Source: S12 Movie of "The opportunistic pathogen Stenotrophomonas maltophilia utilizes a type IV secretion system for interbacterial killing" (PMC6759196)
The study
The authors study a type IV secretion system of the opportunistic bacterium S. maltophilia and the proteins it may deliver into other bacteria. One candidate, Smlt3024, has no recognised functional domain.

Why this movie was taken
It is part of the tests of what Smlt3024 does when made inside E. coli, with no S. maltophilia present. The E. coli carry the plasmid pBRA-pelB-smlt3024: the PelB signal sequence directs the protein to the periplasm, and the promoter is switched on by L-arabinose and repressed by D-glucose. Here the cells are on agar with 0.2% L-arabinose (inducing condition). Companion movies show the same strain in D-glucose and an empty-plasmid strain in L-arabinose. Single panel, greyscale phase contrast; cells look dark, and no fluorescent marker is described. One frame every 10 min; printed clock 0 to 500 min. Methods give 37°C for E. coli imaging. Scale bar 5 µm.

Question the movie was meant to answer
How do individual E. coli cells grow, divide and look over time when periplasm-directed Smlt3024 is induced?

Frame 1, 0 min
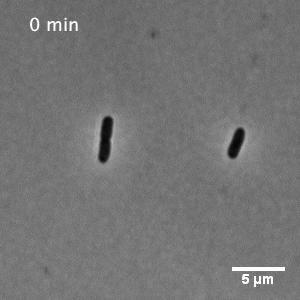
Two E. coli founder cells sit far apart on arabinose agar, and each is about to become a test of what Smlt3024 does to the cell that makes it. E. coli normally grows by inserting new peptidoglycan along its side wall, so it lengthens at near-constant width. It then assembles an FtsZ ring at midcell, which directs septal wall synthesis and splits the rod in two. Arabinose entering the cell should convert AraC from repressor to activator, and the PelB signal should send Smlt3024 through the Sec machinery into the periplasm, where the wall is built and the envelope layers are joined. Harm there could show up as slowed elongation, failed division, altered shape or lysis, and the glucose and empty-plasmid movies are needed to attribute any of these to the protein.

At this point both cells look healthy. They are smooth, straight rods about 1 µm wide and evenly phase-dark, which argues for dense cytoplasm and an intact envelope. One, about 4.4 µm long, is pinched at midcell, so it was well into division when filming began; the other, about 3 µm and unpinched, is probably earlier in its cycle. Phase contrast does not report Smlt3024, so how much has accumulated is unknown.

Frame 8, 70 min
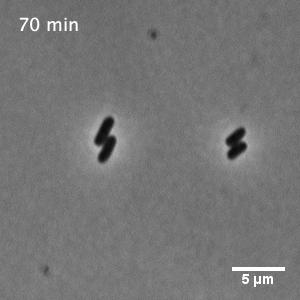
Both founders complete one division but put on little mass, so septation is working while growth is slow. The pinched founder deepens its constriction over the first 20 min, and by 40 min its daughters have separated and slipped past each other. The shorter founder is pinched by 40 min and split by 50 min, its daughters swinging side by side. FtsZ-guided septal synthesis and the hydrolases that cut the shared wall therefore still function.

Summed cell length rises only about 30–40% in 70 min, a doubling time near 2.5–3 h, to daughters of roughly 2.9 and 2.2 µm. In the companion movies, empty-plasmid cells on the same arabinose and this strain on glucose both double in about 45 min from the first frames. Transfer lag or poor medium therefore does not explain the slowness; making Smlt3024 probably does, directly or through the cost of producing and exporting it. Because growth is slow from the outset, the protein was perhaps already acting when filming began: in other E. coli, arabinose promoters switch on within about 4 min at 0.2% arabinose (PMC3935871). The pinched founder's division may still have been largely committed beforehand. All four cells remain smooth, phase-dark rods, with no sign of lysis, swelling or filamentation.

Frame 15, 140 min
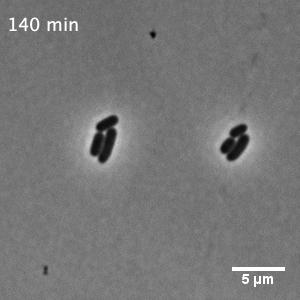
In each microcolony one sister completes a second division while the other is still elongating, so the cells keep cycling, though slowly. In the larger microcolony the upper sister pinches at midcell by about 90–100 min and has split by 120 min, its new daughter then pivoting away. In the smaller one the upper sister also splits by 120 min. The undivided sisters reach roughly 3.6 and 3.0 µm without a clear constriction; both are shorter than the larger founder was at division, so they look like ordinary asynchrony rather than blocked septation.

This division began well into arabinose exposure, so the division machinery is still working, though Smlt3024 levels remain unknown. Summed length rises about 45–50% in 70 min, a doubling time near two hours, with newborns of only about 1.9–2.3 µm. Empty-plasmid cells on the same arabinose double in about 45 min and are born at roughly 3–3.5 µm, so the medium is not the limit. In other E. coli work, nutrient limitation gives small cells, whereas forcing cells to make large amounts of a useless protein slows growth but enlarges them (PMC4631207). Small size with slow growth therefore looks more like restrained biomass production than a simple burden of making protein, or a septation block, although that comparison used a cytoplasmic protein. All six remain smooth and phase-dark.

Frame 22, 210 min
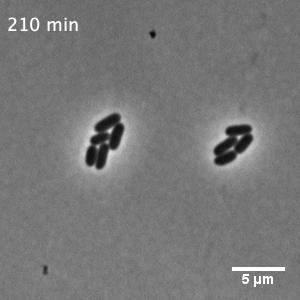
The cells keep growing and dividing at the same slow pace, and both sisters left undivided at 140 min complete septation. This supports reading their delay as ordinary asynchrony rather than a division block. In the larger microcolony the long sister splits by about 180 min. A cell born near 120 min divides by about 190–200 min, and one of its short daughters swings across the others. In the smaller microcolony the long sister separates by about 200 min, while its two neighbours only elongate, from roughly 1.9 to 2.6 µm.

Summed length rises about 45%, so the doubling time stays a little over two hours, arguing against a progressive slowdown so far. It is still roughly three times longer than in the glucose and empty-plasmid movies, which points to a steady restraint that comes with making Smlt3024 rather than with the medium. One cell begins to depart from this: the uppermost cell of the larger microcolony, born near 110 min, lengthens from about 2.3 µm at 140 min to 2.7 µm by 190–200 min and then stops, while the sister born with it has already divided. The nine cells, many under 2.6 µm, keep smooth, phase-dark outlines: Sec export of whatever Smlt3024 is being made has caused no visible swelling, lysis or filamentation.

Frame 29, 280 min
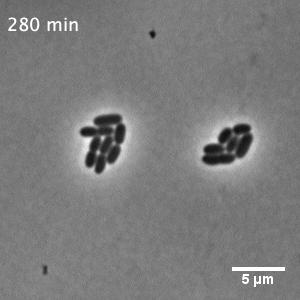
Division now outpaces growth. Five of the nine cells split, yet summed length rises only about 40%, so mean length falls from roughly 2.4 to 2.2 µm and newborns measure just 1.5–2.1 µm. In the smaller microcolony two cells separate, by about 230 and 240–250 min. In the larger one a cell splits near 260–270 min and two side-by-side neighbours, pinched at 270 min, have parted by 280 min; another is deeply pinched. FtsZ-directed septation clearly still works, and the divisions bunch because cells born close together reach division together.

The overall growth rate is unchanged: a 40% rise in 70 min is again a doubling time a little over two hours, so there is still no progressive slowdown. Growth is becoming uneven, however. The uppermost cell of the larger microcolony stays near 2.7 µm for the whole interval, while its neighbour lengthens from 1.9 to 3.2 µm. A long cell on the outer side of the smaller microcolony also levels off, at about 2.6 µm from roughly 260 min. Neighbours share the agar, so differing Smlt3024 load or inherited damage is more likely than local starvation, though neither is measured. Cells enclosed by others look paler, as they also do in the control microcolonies, so this is an effect of neighbouring phase halos; none lyses or swells.

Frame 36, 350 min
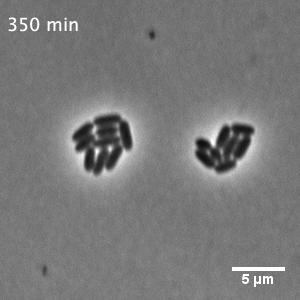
Elongation now outpaces division, reversing the previous interval's balance and suggesting that the short newborns were partly a product of clustered divisions. Summed length rises about 30% while cell number goes from 14 to 17, so mean length recovers from roughly 2.2 to 2.3 µm. The doubling time is nearer three hours than two, a first hint of slowing. The deeply pinched cell in the larger microcolony separates by about 290–300 min, as does the longest cell of the smaller one. Another cell there then elongates and divides by about 340 min, so septation still works.

Growth differs sharply between cells. The uppermost cell of the larger microcolony has stayed near 2.7 µm since about 200 min and has not divided since its birth near 110 min. One long cell on the outer side of the smaller microcolony stays at about 2.6 µm, while many short neighbours gain 20–50%. Because neighbours share the medium, cell-to-cell differences are plausible, perhaps in Smlt3024 level or metabolic state. The stalled cells remain intact rods, arguing against lysis. Paler, softer outlines at 350 min are probably defocus, as debris blurs too.

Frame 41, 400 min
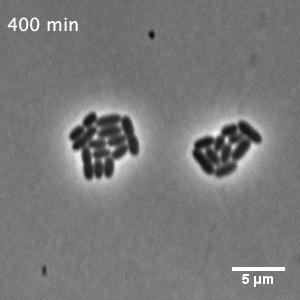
Division again runs ahead of growth: six of 17 cells split, giving 23, while summed length rises only about 20–25%, so mean length slips from about 2.3 to 2.1 µm. In the larger microcolony a lower cell separates by 370 min and three more by 390–400 min; two divide in the smaller by about 390–400 min. Newborns are about 1.4–1.8 µm, so septation is still completing and biomass production remains the better candidate for the limit. Growth over the last two intervals corresponds to a doubling time of roughly 2.5–3 h, against two hours earlier, which hints at gradual slowing, though length error is large.

The side cell of the larger microcolony lengthens from about 2.9 to 3.7 µm and pinches at midcell, while its adjacent uppermost neighbour has not grown for about 190 min. That contrast argues against shared medium alone, and perhaps reflects differing Smlt3024 levels or inherited damage. The stalled cell remains an intact rod: stasis rather than lysis.

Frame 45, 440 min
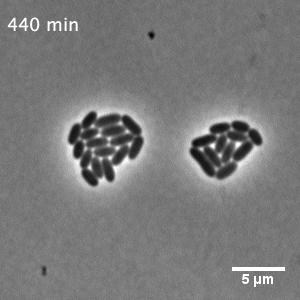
The cells divide about as fast as they grow: four of 23 divide, giving 27, while summed length rises about 15–20%, so mean length stays near 2.1 µm. That corresponds to a doubling time of roughly 2.5–3 h, in line with the two preceding intervals and longer than the two hours or so seen earlier, so a modest slowing now looks real rather than measurement error.

In the larger microcolony, the pinched side cell splits by about 410 min and its daughters then hinge apart. They reach about 2.5 and 2.3 µm, which shows active wall synthesis after septation. Two other long cells there separate by about 420 min, and one in the smaller microcolony by about 430 min.

The uppermost cell still measures about 2.5 µm, having neither grown for some four hours nor divided since its birth near 110 min, beside these growing neighbours, so its near-arrest is probably cell-intrinsic. In the smaller microcolony, two outer cells likewise stay near 2.4 and 2.1 µm, whereas the lower-edge long cell lengthens from about 3.0 to 3.5 µm without a clear constriction, perhaps only delayed. Cells that stop growing add nothing to the total and so may account for part of the slowing. No cell visibly lyses or swells; inner cells look paler from overlapping phase halos, as in the control microcolonies.

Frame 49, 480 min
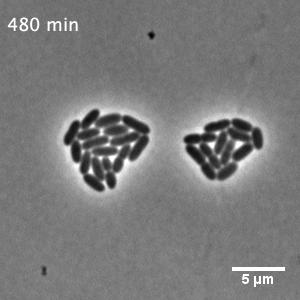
The cells keep cycling slowly, and the long lower-edge cell of the smaller microcolony finally divides, so its septation was delayed rather than blocked. It reaches roughly 4.2–4.4 µm, kinks near midcell by 470 min and has split by 480 min into slightly unequal daughters. Its neighbour in that microcolony and a lower cell of the larger one also separate by 480 min, giving about 30 cells. Two more are deeply pinched, so FtsZ-directed division still works after eight hours on arabinose.

Summed length rises about 15–20%, a doubling time still near 2.5 h, but unevenly. The two hinged daughters grow from about 2.3–2.5 to 2.8–3.0 µm. The uppermost cell beside them stays near 2.5 µm, without growth for well over four hours and undivided since its birth about 370 min ago. Two cells on the outer side of the smaller microcolony also fail to lengthen, staying near 2.3 µm since about 260 min (at first 2.6 µm) and near 2.1–2.2 µm since about 350 min. All three border open agar, so crowding is an unlikely cause; differing Smlt3024 load is possible but unmeasured. No cell visibly swells or lyses.

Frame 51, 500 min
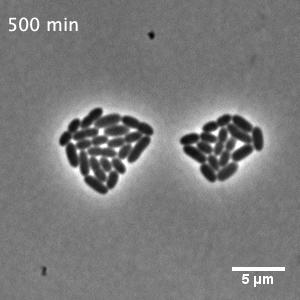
The cells go through a burst of divisions with little new mass: nine of 30 separate in 20 min, giving about 39, while summed length rises only around 10%. Mean length drops from about 2.3 to 1.9 µm and newborns are about 1.2–1.8 µm, so septa started earlier are being completed. The two pinched cells part by 490 min, and seven more separate by 500 min, including one hinged daughter; her sister reaches about 3.0 µm undivided. The near-arrested uppermost cell remains about 2.5 µm, having not grown for some 300 min or divided since its birth near 110 min, and three other cells also show no recent elongation.

Over the whole movie, cell number rises nearly 20-fold but summed length only about 10-fold, a mean mass-doubling time near 2.5 h. The two ratios differ mainly because the first count includes a founder that was almost two cells and the last follows a division burst. Control cells, with empty plasmid on arabinose or with this plasmid on glucose, double in about 45 min and cover the field by about 350 min, so the medium is not what slows these. No cell visibly lyses, swells or filaments. Producing periplasmic Smlt3024 therefore probably restrains biomass production rather than breaking the envelope or blocking division.

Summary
E. coli lengthens by building peptidoglycan along its side wall and divides when an FtsZ ring directs septation. Arabinose should make the cells produce Smlt3024 and export it through Sec to the periplasm, where this wall is assembled. The two founders grew slowly from the first frames but kept dividing. Both had divided by 50 min, giving six cells by 140 min, 17 by 350, 27 by 440 and about 39 by 500. Summed length rose about 10-fold, a mean doubling time near 2.5 h: a little over 2 h between 70 and 280 min, nearer 2.8 h afterwards, a modest slowing. Division came in clusters: at 210–280 and 480–500 min it outran elongation, leaving newborns of about 1.2–2.1 µm. Growth was uneven: one cell, born near 110 min, stopped lengthening by about 200 min and never divided, and at least three others later stalled beside dividing neighbours, whereas another reached over 4 µm before dividing by 480 min. Septation and envelope integrity therefore persisted, while biomass production probably limited the cells. Smlt3024 itself was never visualised.

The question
Under inducing conditions, individual cells grow slowly, complete division repeatedly and remain short, intact rods. The 0, 140, 350, 440 and 500 min frames show this clearly, without visible lysis, swelling or filamentation. The companion movies make the contrast specific: empty-plasmid cells on arabinose and the same strain on glucose double in about 45 min and cover the field by about 350 min, so neither arabinose medium nor the uninduced plasmid causes the roughly threefold slowing. A review by workers on these secretion systems likewise describes periplasm-directed Smlt3024 as inhibiting E. coli growth (PMC6536674). The movies do not show how it does so, and cannot fully exclude the cost of making and exporting a protein, because the empty plasmid makes none.

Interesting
1. At least four cells stop growing yet stay intact: the uppermost cell of the larger microcolony from about 200 min, two outer cells of the smaller one from about 260 and 350 min, and an inner cell of the larger one from about 370 min. This could be high Smlt3024 load, inherited damage or dormancy. The arrest is fairly certain, its cause unknown. Staggered induction is a weaker explanation, since in other E. coli 0.2% arabinose switches cells on within minutes and nearly together (PMC3935871). Tagged Smlt3024 with a membrane-potential dye, followed by a shift to glucose, would test load and reversibility.

2. Cells divide at small size, with newborns of 1.2–2.3 µm against about 3–3.5 µm in the empty-plasmid strain. Elsewhere, nutrient limitation shrinks E. coli, whereas useless protein production slows growth but enlarges them (PMC4631207). Small cells thus resemble starvation more than burden, as if Smlt3024 restricted energy or nutrient supply while sparing the divisome. Confidence is moderate, because that study's protein stayed in the cytoplasm. An inactive, equally exported Smlt3024 variant, with measurements of membrane potential and ATP, would separate these.

3. Growth is slow, and the founders divide at only about 4–5 µm, from the start, against 6–7 µm in the empty-plasmid strain. Smlt3024 may act very early, or some may have been made before filming. Confidence is low with two founders. Switching cells from glucose to arabinose under the microscope would time the onset.

